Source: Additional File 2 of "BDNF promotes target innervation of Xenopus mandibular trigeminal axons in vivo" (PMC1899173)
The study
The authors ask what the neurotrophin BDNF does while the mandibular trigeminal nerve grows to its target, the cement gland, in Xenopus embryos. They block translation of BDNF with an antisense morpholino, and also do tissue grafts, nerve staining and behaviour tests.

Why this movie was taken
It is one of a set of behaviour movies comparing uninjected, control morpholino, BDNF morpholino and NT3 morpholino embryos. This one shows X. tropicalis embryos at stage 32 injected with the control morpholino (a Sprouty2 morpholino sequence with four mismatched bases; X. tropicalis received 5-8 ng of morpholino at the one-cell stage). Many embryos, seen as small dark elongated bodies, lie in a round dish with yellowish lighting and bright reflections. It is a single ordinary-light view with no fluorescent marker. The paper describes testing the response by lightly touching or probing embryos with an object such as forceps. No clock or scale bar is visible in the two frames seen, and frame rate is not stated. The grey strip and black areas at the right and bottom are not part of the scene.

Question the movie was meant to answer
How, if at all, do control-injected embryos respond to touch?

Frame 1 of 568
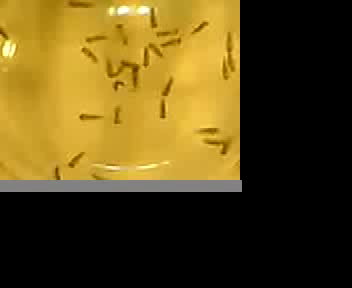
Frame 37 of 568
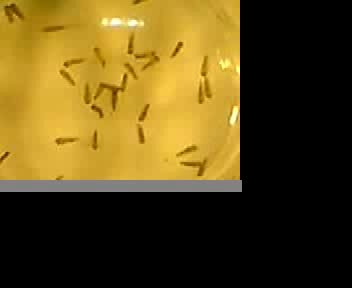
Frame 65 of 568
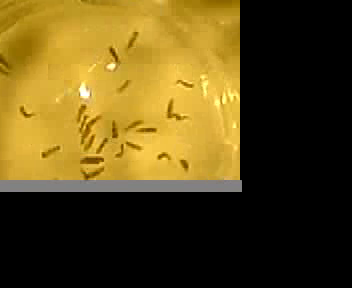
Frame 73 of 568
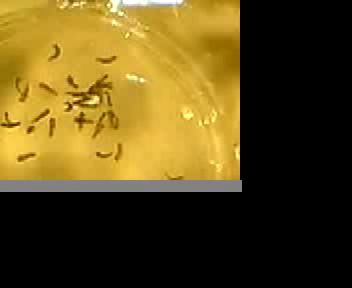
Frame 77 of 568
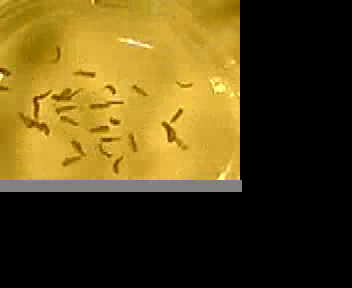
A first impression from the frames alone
One embryo coils repeatedly without travelling, before and after every disturbance, and is never seen fully straight in the sampled frames. Seen: between disturbances one embryo cycles through hook, C, U, near-closed ring, zigzag and arch while neighbours stay straight. It is already bending at frame 1, before the first visible stirring, and is still bending at 567, when most others are quiet. It gains no ground, and in the sampled quiet frames it always looks compact or kinked. Established: Xenopus tadpoles have deep, slow struggling distinct from swimming, and younger embryos coil. Inference: it might have a struggling-like rhythm, uncoordinated head-to-tail timing, failed bout termination or an injection defect. A simpler option the notes did not raise is that it is still inside a clear vitelline envelope, which would keep it bent, turn its contractions into rotation on the spot and provide constant skin contact. The open space around it at 356-405 fits this weakly. No membrane is resolved, and identity is not continuous through the swirls. If it is a free animal, a control showing ongoing activity without progress matters for scoring the baseline.

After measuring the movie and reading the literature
One control tadpole turns continuously in one direction
In one dish of control-injected frog embryos, a bent embryo turned anticlockwise almost on the spot, about once every 15-17 video frames, in all four calm intervals measured, while its neighbours lay mostly still.

Several tests this claim would need cannot be run on the film: following the embryo through the stirs, looking for an envelope, finding its dorsal side, and timing it in seconds. A test for head-first movement was run and came out mixed.

Between stirrings most control-injected embryos lie straight and still. In 4 of 4 measured calm intervals, one does not. After stabilising the film on its neighbours, a bent body sweeps out a disc where the first reader placed it.

The measurement changes the description. What looked like a sequence of hooks, rings and arches is one curved body turning anticlockwise, once every 14.8, 16.7, 15.3 and 16.1 frames. Smoothed tracks give 24.6 turns; raw tracks give 21.2, with 20-31% of single steps backwards. Shuffled frames lose the order. The body tightens to about 12 px and opens to 18-21 px in 13 of 87 usable frames; straight neighbours are about 21 px long. Its outline is smaller than theirs, for reasons I cannot settle. It moves only a few pixels per interval. Frames 1-9 are nearly frozen.

The simplest reading is an embryo with a lasting one-sided bend whose strokes turn it in a tight circle. That is inference; the cause, skeletal, muscular, neural or handling, is untested. Alternating struggling should flip the bend, and large deviations occur in 0-6% of frames, though coarse sampling could hide small alternation. A close-fitting vitelline envelope conflicts with the near body-length opening; a loose one is not excluded. That the four episodes are one animal is inferred from hand, period and appearance.

With equal sampling, the rotation detector scored 751-1186 in 10 of 10 windows here and no more than 472 in 34 windows of the three other movies. Some windows overlap, the detector was refined after a weaker version, and crowding could hide a circler. NT3 embryos show short-lived rings. One animal in one dish says nothing about the morpholino.

The passages read in the paper call control embryos normal in touch response and mention no circler; Figure 3, the figure of this experiment, shows none. One such animal does not alter the group comparison, but its unprovoked movement should not be scored as a touch response. Circular swimming with a deflected tail is already reported in midbrain-lesioned hatchlings (PMC9810627). What is left as new is one unoperated control-injected embryo: real, measurable and of modest interest.

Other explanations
1) Vitelline envelope (about 10%). Decisive test, seeing or removing it, cannot be run. For: compact posture, turning on the spot, smaller outline. Against: it opens to about 18-21 px in 13 of 87 frames while the tight coil is about 12 px, and by eye its tip reaches a neighbour. A loose envelope of near body length is not excluded.
2) Struggling or alternating coiling (about 8%). Needs high-speed film or motor recording, not available. Against: 180-degree flips of the opening would be common; deviations over 90 degrees are in 0-6% of frames. Backward single-frame steps (20-31%) and coarse sampling leave room for small fast alternation on top of the bias.
3) Ordinary spiral swimming, or different animals in turn (about 10%). For: hatchlings can swim in an upward spiral if water is deep; identity is not tracked. Against: same hand in 4 of 4 intervals; not found in uninjected embryos.
4) Ciliary rotation (about 1%): shape changes between frames imply muscle.
5) Camera or codec artefact (under 1%): adjacent embryos stay still after stabilisation.

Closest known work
Nearest: PMC9810627 (opened). Hatchling X. laevis with midbrain lesions swim in circles pivoting around one area, with tail deflection at rest, which the authors propose as the cause; controls swim forward. Same: young Xenopus, circular movement with little displacement. Differs: surgical lesion, touch-evoked episodes that end, other species. Left as new: only one unoperated control-injected X. tropicalis embryo turning one way in four calm intervals. PMC3741378 (opened): circling or rolling after unilateral vestibular lesion, at older stages. PMC5494356 (opened for keywords): swimming and struggling; no circling passage returned. PMC4213728 (abstract only): manganese-treated zebrafish larvae with curved spine swim in circles.

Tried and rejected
First crops used wrong coordinates because the picture fills only 242 x 180 of the 352 x 288 frame (corrected). The numerical peaks of the activity map were often edges or reflections. The normalised rotation detector was confused by slow drift and missed the coiler as top anticlockwise peak in some main-movie windows; the amplitude version at matched sampling replaced it. Head-versus-tail leading was inconclusive. No movie metadata gave a frame rate, so no seconds are stated.

